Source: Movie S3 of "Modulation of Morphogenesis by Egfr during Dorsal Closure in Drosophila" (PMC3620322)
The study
The authors ask what role the receptor Egfr has in dorsal closure, when the epidermal sheets on the two sides of the embryo meet over a dorsal opening covered by the amnioserosa, a single layer of large, flat extra-embryonic cells. They use mutant alleles, tissue-specific changes in Egfr signalling, stained embryos and live imaging.

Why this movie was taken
It is one of a set of live recordings of Egfr mutant embryos, to be compared with embryos carrying the same reporter without the mutation. This embryo is mutant for Egfr f2, a severe loss-of-function allele. It expresses Ubi-DEcadherin-GFP, which marks cell outlines (shown in grey). There is a single panel, filmed by time-lapse confocal microscopy with a 20X objective, with the embryo in a hanging drop to avoid compression. The movie covers the period around germband retraction, which precedes dorsal closure. It has 60 frames; the frame interval, total duration, scale and embryo orientation are not stated.

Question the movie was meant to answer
How do the amnioserosa and the rest of the embryo behave over this period when Egfr function is lost?

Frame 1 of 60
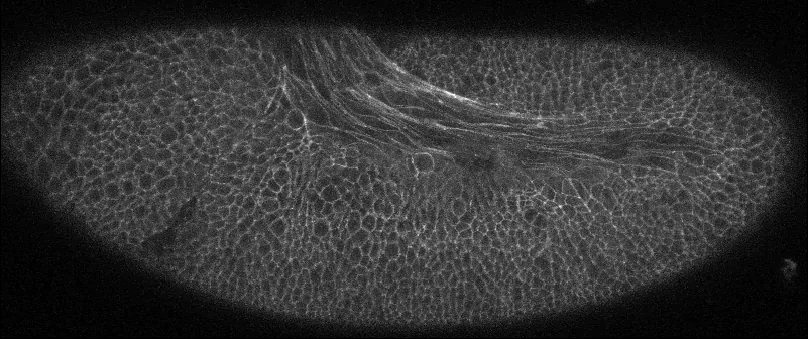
The embryo's germband is already far extended but probably still finishing extension, well before retraction. Its trunk epidermis curls around the posterior pole and runs forward over the back, so the tail end lies dorsally, not far behind the head. An oblique cleft behind the head, probably the cephalic furrow, is still open, and large rounded epidermal cells, probably in or near mitosis, are scattered among the small polygons; both fit this earlier stage. The amnioserosa spans the space between the two arms of the U. DE-cadherin-GFP, at the adherens junctions, outlines its cells as long, nearly parallel strips, bending up over the back anteriorly and tapering toward the posterior turn.

In normal retraction, the germband uncurls and carries the tail to the posterior end while amnioserosa cells shorten from elongated to broad, flat polygons. In other embryos, the alignment of these long cells contributes mechanically to retraction (PMC11234378), and Egfr mutants are known to lose the amnioserosa early and fail to retract (PMC6945037).

The experiment asks whether these tissues stay intact and complete the movement when Egfr function is severely reduced. At this point the amnioserosa is continuous and attached to the epidermis, with no obvious tear, so the mutant has built and stretched the tissue; any failure must be judged from what follows.

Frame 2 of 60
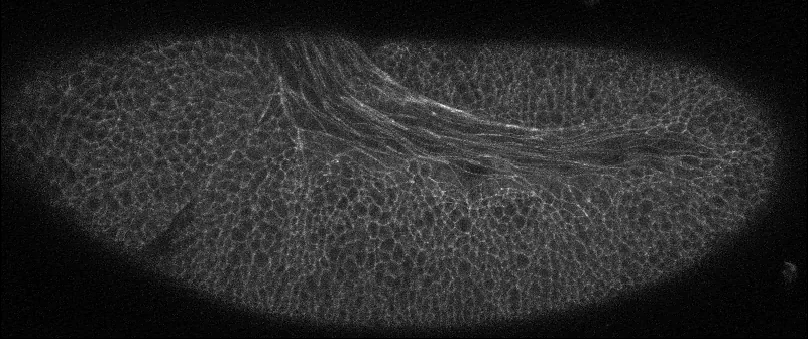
The lateral epidermis is in the middle of a round of cell division, while germband retraction has not begun. The large round cell beside the ventral edge of the amnioserosa has been replaced by two smaller cells pressed together at the same place, most simply its daughters after cytokinesis. That supports the earlier guess that the rounded cells are in mitosis. Many other large, round outlines are still present across the flank, so divisions are spread out in time rather than ending together. The epidermis therefore divides, and remains a continuous sheet, with severely reduced Egfr function.

The amnioserosa cells keep their long, parallel shape, and the tail end of the germband still lies far forward over the back. Along the ventral flank the boundary with the epidermis is now easier to follow, probably because neighbours have flattened after dividing or because the focal plane has shifted. The generally fainter DE-cadherin-GFP is more likely optical than a loss of junctions, since the outlines remain connected.

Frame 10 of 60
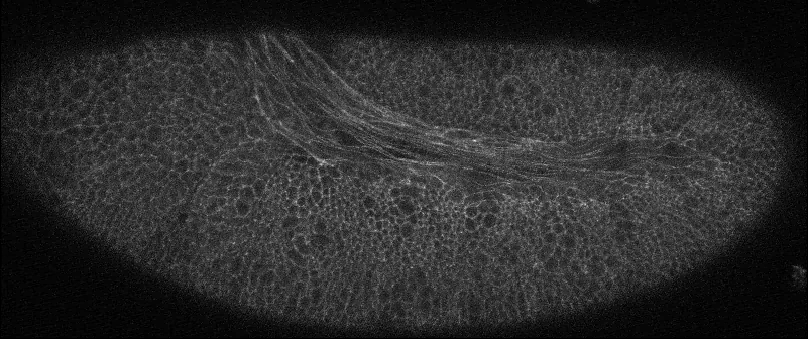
The germband is still creeping forward, not retracting. The tail end, where it meets the amnioserosa over the back, moves headward relative to the flank by about 4% of embryo length, and the exposed dorsal stretch of amnioserosa has narrowed. A slight roll of the embryo could contribute to the narrowing. The oblique fold behind the head, probably the cephalic furrow, flattens over the same period. Together these suggest the slow, late phase of extension.

The epidermis also keeps dividing. Much of the flank is now made of smaller cells, while new large, round cells, probably mitotic, appear among them beside the amnioserosa and in the dorsal arm. The amnioserosa cells stay long and parallel, and their jagged anterior-ventral border becomes smoother as neighbouring cells rearrange. DE-cadherin-GFP outlines remain continuous, so reduced Egfr function has caused no visible break so far.

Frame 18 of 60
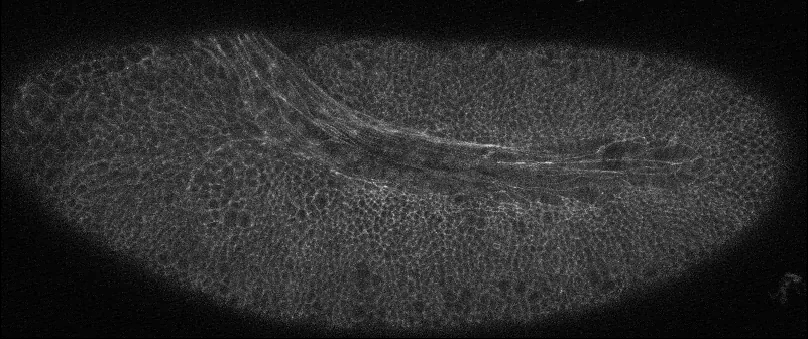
The flank epidermis has largely finished this wave of division. The large, rounded, probably mitotic cells beside the amnioserosa and in the dorsal arm mostly disappear early in the interval, leaving small, tightly packed polygons. Larger cells persist mainly behind the head fold and in the head.

The amnioserosa appears slightly broader along the flank, and a few cells near the posterior turn open into wider outlines. This may be the first loosening of the elongated shape, but most cells remain strip-like. DE-cadherin-GFP now gathers into straight, bright lines along and near the dorsal-arm border, probably because junctions have aligned, perhaps under tension; stacked or edge-on membranes could look similar. The dimmer centre may have left the focal plane, so it is not evidence of lost adhesion.

The tail end still inches headward, so retraction has not begun. The anterior amnioserosa edge shifts forward too, so the narrowing I reported dorsally does not continue, and some embryo rolling remains possible. The tissues stay joined despite reduced Egfr function.

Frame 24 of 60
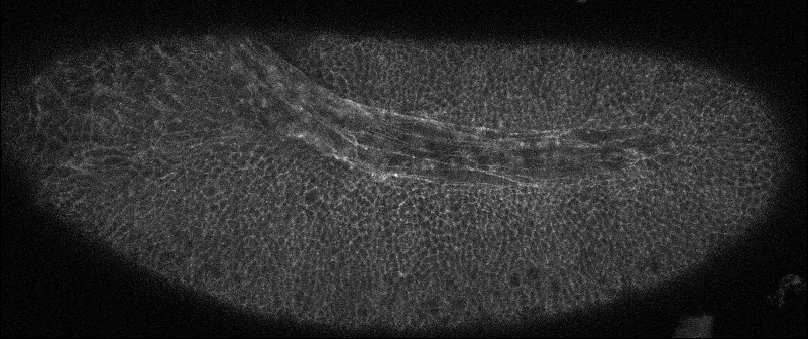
The amnioserosa is still a continuous sheet of long cells, but rounded patches about the size of cells now appear within it, most densely in its anterior stretch behind the head. They could be yolk or cell bodies beneath the sheet, or the first amnioserosa cells rounding up; in hindsight mutants, which also lose this tissue early, apoptotic corpses are seen here (PMC6945037), but this reporter does not mark death. The hairpin of DE-cadherin-GFP outlines at the posterior tip shifts gradually away from the posterior turn, probably reflecting early shortening of the cells or narrowing of the space between the arms. The wider outlines near the turn have narrowed rather than spread, which weakens my earlier suggestion that cells were loosening there.

The central junctions fade and then reappear suddenly as unbroken parallel lines. At that moment the embryo rolls, carrying head, flank and dorsal arm toward the back together, so the recovery is a change of view and focus and supports the earlier view that adhesion was not lost.

The tail end stops advancing headward before the roll, so extension has probably ended, but retraction is not evident. The large cells behind the head fold have mostly given way to small polygons, consistent with division ending, while head cells form aligned, elongated rows, perhaps as furrows begin to shape the head.

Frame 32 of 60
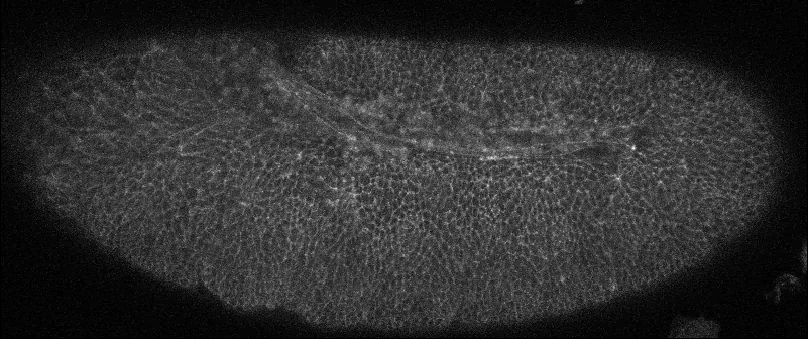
The anterior amnioserosa is breaking down while the germband stays extended. Between the head and the tail end, the strips that crossed the back fade from their anterior end, rounded patches take their place, and a dark gap opens in front of the tail. Along the dorsal-arm border, straight DE-cadherin-GFP junctions give way to a hazy, patchy band, while several long junctions persist nearer the flank. Cells rounding up or dying, folding, or tilting out of focus could each contribute; haze alone does not establish death.

The exposed amnioserosa also looks narrower, but much of this is the embryo rolling: flank, dorsal arm and head together slip toward the back early in the interval while the embryo's outline stays put. Any true crowding of cells between the arms is therefore smaller than it looks. The tail end has not moved toward the posterior pole.

The flank epidermis develops small clusters of bright junctions with converging outlines, possibly apical constriction at tracheal pits or early grooves. A ventral indentation behind the head appears and persists, consistent with furrow formation. The trunk epidermis therefore still reshapes itself with severely reduced Egfr function.

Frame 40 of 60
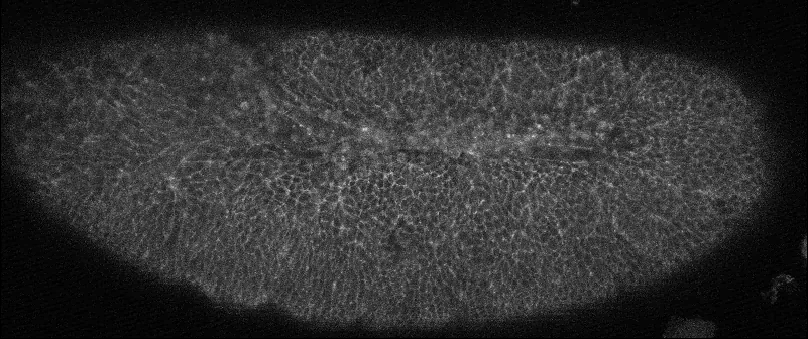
The amnioserosa is losing its organized, strip-like arrangement while the germband remains extended. Early in the interval most of the long DE-cadherin-GFP junctions break into short, faint segments, and the outlines between the arms become no better aligned than those of the flank. Rounded, roughly cell-sized patches and bright specks then fill the territory. Because the neighbouring flank stays sharp, real disorganization is now more likely than defocus. The cells are probably rounding up and dying, as the amnioserosa does in hindsight mutants (PMC6945037), but yolk or hemocytes could look similar and this reporter does not mark death. Dark slits lie along the flank border; the posterior one is edged by surviving long junctions, so it may be a remaining amnioserosa cell rather than a tear.

The damage is not confined to the amnioserosa. Over the dorsal head, cell outlines blur and similar rounded patches appear, so the head epidermis may be failing too, or sinking out of focus.

The tail end shows no clear movement toward the posterior pole. A failing amnioserosa would deprive retraction of a mechanical partner.

The trunk epidermis holds together. Bright junctions converge into rosette-like clusters in both arms, strengthening the case for tracheal pits or grooves, while flank cells beside the amnioserosa show wider outlines.

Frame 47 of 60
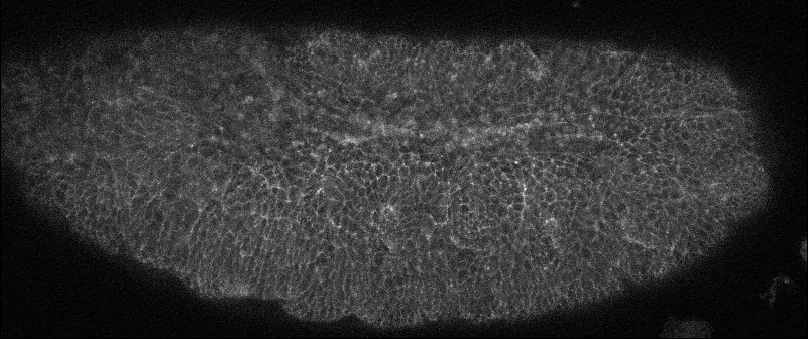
The germband stays extended while its epidermis continues segmental shaping. In the flank, some converging junctions resolve into compact clusters, one now ring-like, repeating along the trunk with curved rows of cells beside them. This regular spacing strengthens the case for tracheal pits, where cells constrict apically and sink inward. In other embryos invagination starts around stages 10 and 11, driven by mitosis together with EGFR and FGFR signalling (PMC6707767), so it may be weakened here, but it has at least begun. Grooves indent the dorsal arm, the posterior turn loses its smooth curve, and indentations deepen behind the head on the ventral side.

Between the arms, the amnioserosa territory condenses: scattered rounded patches give way to a narrower, brighter seam, and the dark slits shrink. The remnant is probably being folded or compressed, with cell death still possible but unproven. Toward the posterior tip a few long junctions survive, so disorganization is not uniform.

The tail end has not moved posteriorly. Normal embryos also have tracheal pits before they retract, so this alone is not yet a failure; the grooves on an unretracted trunk are the first hint that retraction is late.

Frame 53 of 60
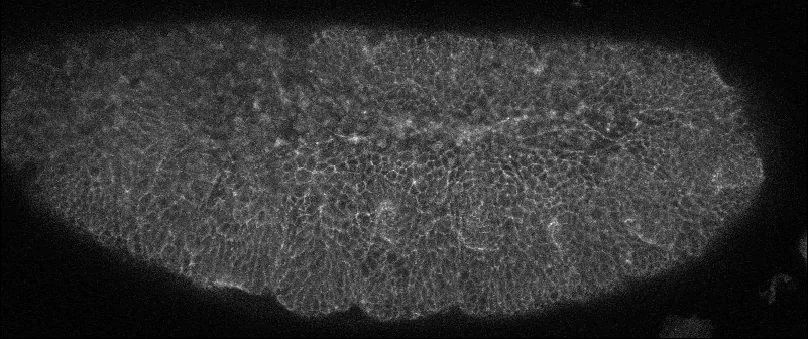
The ventral germband keeps dividing into segmental bulges while the germband itself stays extended: the indentations behind the head sharpen and the one behind them deepens. At the posterior turn, junctions gather into a bright cluster joined to the edge by a straight line, probably the next groove or pit of the same segmental series. Most clusters and curved junction lines along the flank hold their spacing, consistent with persisting tracheal pits and grooves, but I cannot see how deeply they have invaginated.

Between the arms, the condensed amnioserosa seam becomes patchier again, so the last note's narrowing was not steady. A few long DE-cadherin-GFP junctions still run toward the posterior tip. Rounded patches cover the dorsal head as well as the gap behind it, where few epidermal outlines remain; they could be dying cells, hemocytes or yolk. Flank cells bordering the seam show broad, continuous polygonal outlines, so the trunk epidermis keeps its junctions as its neighbours deteriorate.

The tail end still lies just behind the head. Continued segmental shaping without retraction argues against a general developmental arrest.

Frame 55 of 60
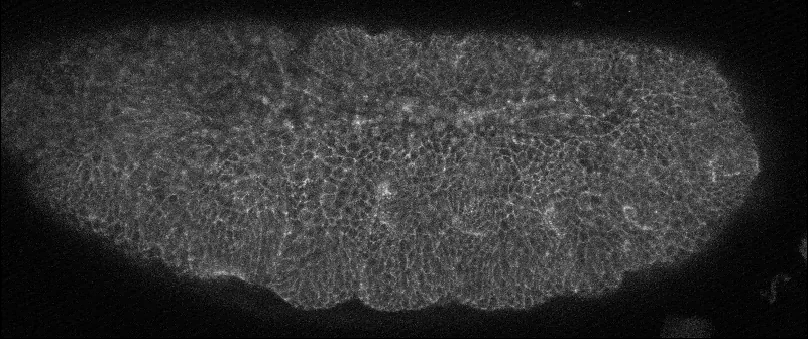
The epidermis keeps segmenting while the germband stays extended. Along the ventral side the bulges persist, and a further indentation becomes clear behind the third one, ahead of an older step that has grown more pronounced toward the posterior turn. Groove formation is probably spreading posteriorly. At the posterior turn, the junction cluster and the line joining it to the edge stand out more sharply, so this looks like a lasting groove. The dorsal-arm lobes near the tail end show better in profile, but the embryo has rolled slightly toward the back in these frames, so they are not necessarily deeper.

In the flank, one probable tracheal pit tightens from a curved line into a compact DE-cadherin-GFP cluster, and the most posterior one becomes a clearer hook. This fits continuing apical constriction, although the roll and a focal shift could contribute.

The amnioserosa seam remains patchy, with a few long junctions persisting toward its posterior tip, so the tissue is neither recovering nor completely lost. The tail end shows no net posterior movement.

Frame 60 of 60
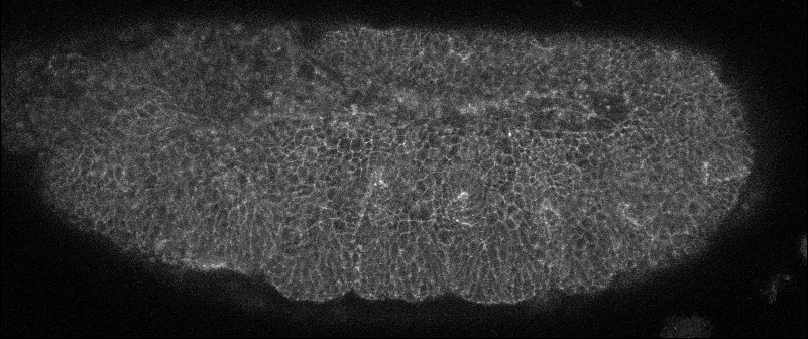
The movie ends with the germband still extended: the tail end remains just behind the head. The tip of the dorsal arm slips back relative to the flank by only about 2% of embryo length, little enough for rolling to explain, so there is no clear retraction. In an embryo with the same reporter but no mutation, retraction begins while the trunk is still smooth; here the trunk is lobed and still unretracted, so retraction is probably late, though a block and a delay cannot be told apart.

The flank epidermis meanwhile keeps shaping segments. A second probable tracheal pit gathers its diffuse junctions into a compact DE-cadherin-GFP cluster, while the one anterior to it shrinks. From that anterior cluster, an increasingly distinct line of junctions runs ventrally toward a groove notch, probably marking cells aligned along a segmental furrow.

Between the arms, the rounded patches fade and a dark gap becomes clearer at the amnioserosa's posterior tip, bordered by a surviving long junction. It could be a fold or local tissue loss. The dorsal head still shows patches and few outlines. Overall, the amnioserosa deteriorates and probably the dorsal head with it, while the trunk epidermis stays continuous. This is consistent with Egfr being needed for amnioserosa integrity, though cell death remains unproven here.

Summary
Germband retraction normally pairs an uncurling epidermis with an amnioserosa whose long, aligned cells help the movement mechanically and shorten as it proceeds. In this Egfr f2 mutant the amnioserosa starts as a continuous sheet of long, parallel cells (frame 1). The epidermis divides until about frame 18, while the tail end creeps headward and stalls by about frame 22.

Rounded patches appear in the anterior amnioserosa by about frames 20–24. Its strips across the back are lost by frame 32, and by about frames 34–36 outlines between the arms are no better aligned than those of the flank. A few long junctions survive near the posterior tip through frame 60. Some of the narrowing between frames 22 and 32 is the embryo rolling. From about frame 36 the dorsal head also loses outlines and fills with rounded patches.

The trunk epidermis stays continuous. Clusters of junctions, probably tracheal pits, sharpen from frame 42, and segmental grooves deepen on both arms through frames 44–60. The tail end still lies just behind the head at frame 60. The frame interval is not stated.

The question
The movie answers most of it. With Egfr function lost, the amnioserosa forms and elongates (frames 1–18), then breaks down while the germband is still extended (frames 24–40), without becoming a sheet of broad, flat cells. The dorsal head deteriorates too, and the trunk keeps its junctions and makes grooves. In the study's control movie, the amnioserosa and head keep their outlines and retraction begins while the trunk is still smooth; here the trunk is lobed and unretracted, so retraction is probably late. A second Egfr mutant (f2/H25) of the same study shows the same order, with rounded bodies replacing the strips in 41–54 minutes and the germband still extended at about 2.5 hours.

The movie does not show whether amnioserosa cells die, fold inward or sink, whether their loss causes the retraction defect, or whether retraction is blocked or only delayed. It lacks a death marker and a frame interval.

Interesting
1. Amnioserosa order is lost unevenly: the anterior stretch and dorsal-arm side go first (frames 24–32), and junctions near the posterior tip last longest (to frame 60). Survival signals or mechanical load may differ regionally. Confidence is moderate, since rolling and depth contribute. In hindsight mutants, premature amnioserosa death and failed retraction are rescued by p35 or by activating the Egfr pathway (PMC6945037), so a caspase reporter and p35 in this mutant would be direct tests.

2. Segmental grooves and probable tracheal pits develop on an unretracted germband (frames 42–60), suggesting that this shaping can start without retraction or full Egfr function. Confidence is fairly high for the grooves and moderate for the pits; pits normally form before retraction anyway. Trachealess staining and cross-sections would identify the pits and measure their depth; restoring Egfr only in the amnioserosa would test whether retraction recovers.

3. The dorsal head fails alongside the amnioserosa while the trunk does not (frames 36–60). Head cells may depend on the same survival signal, or hemocytes and debris may spread over them. Confidence is moderate for lost outlines and low for the cause. A caspase reporter with a hemocyte marker would separate these.

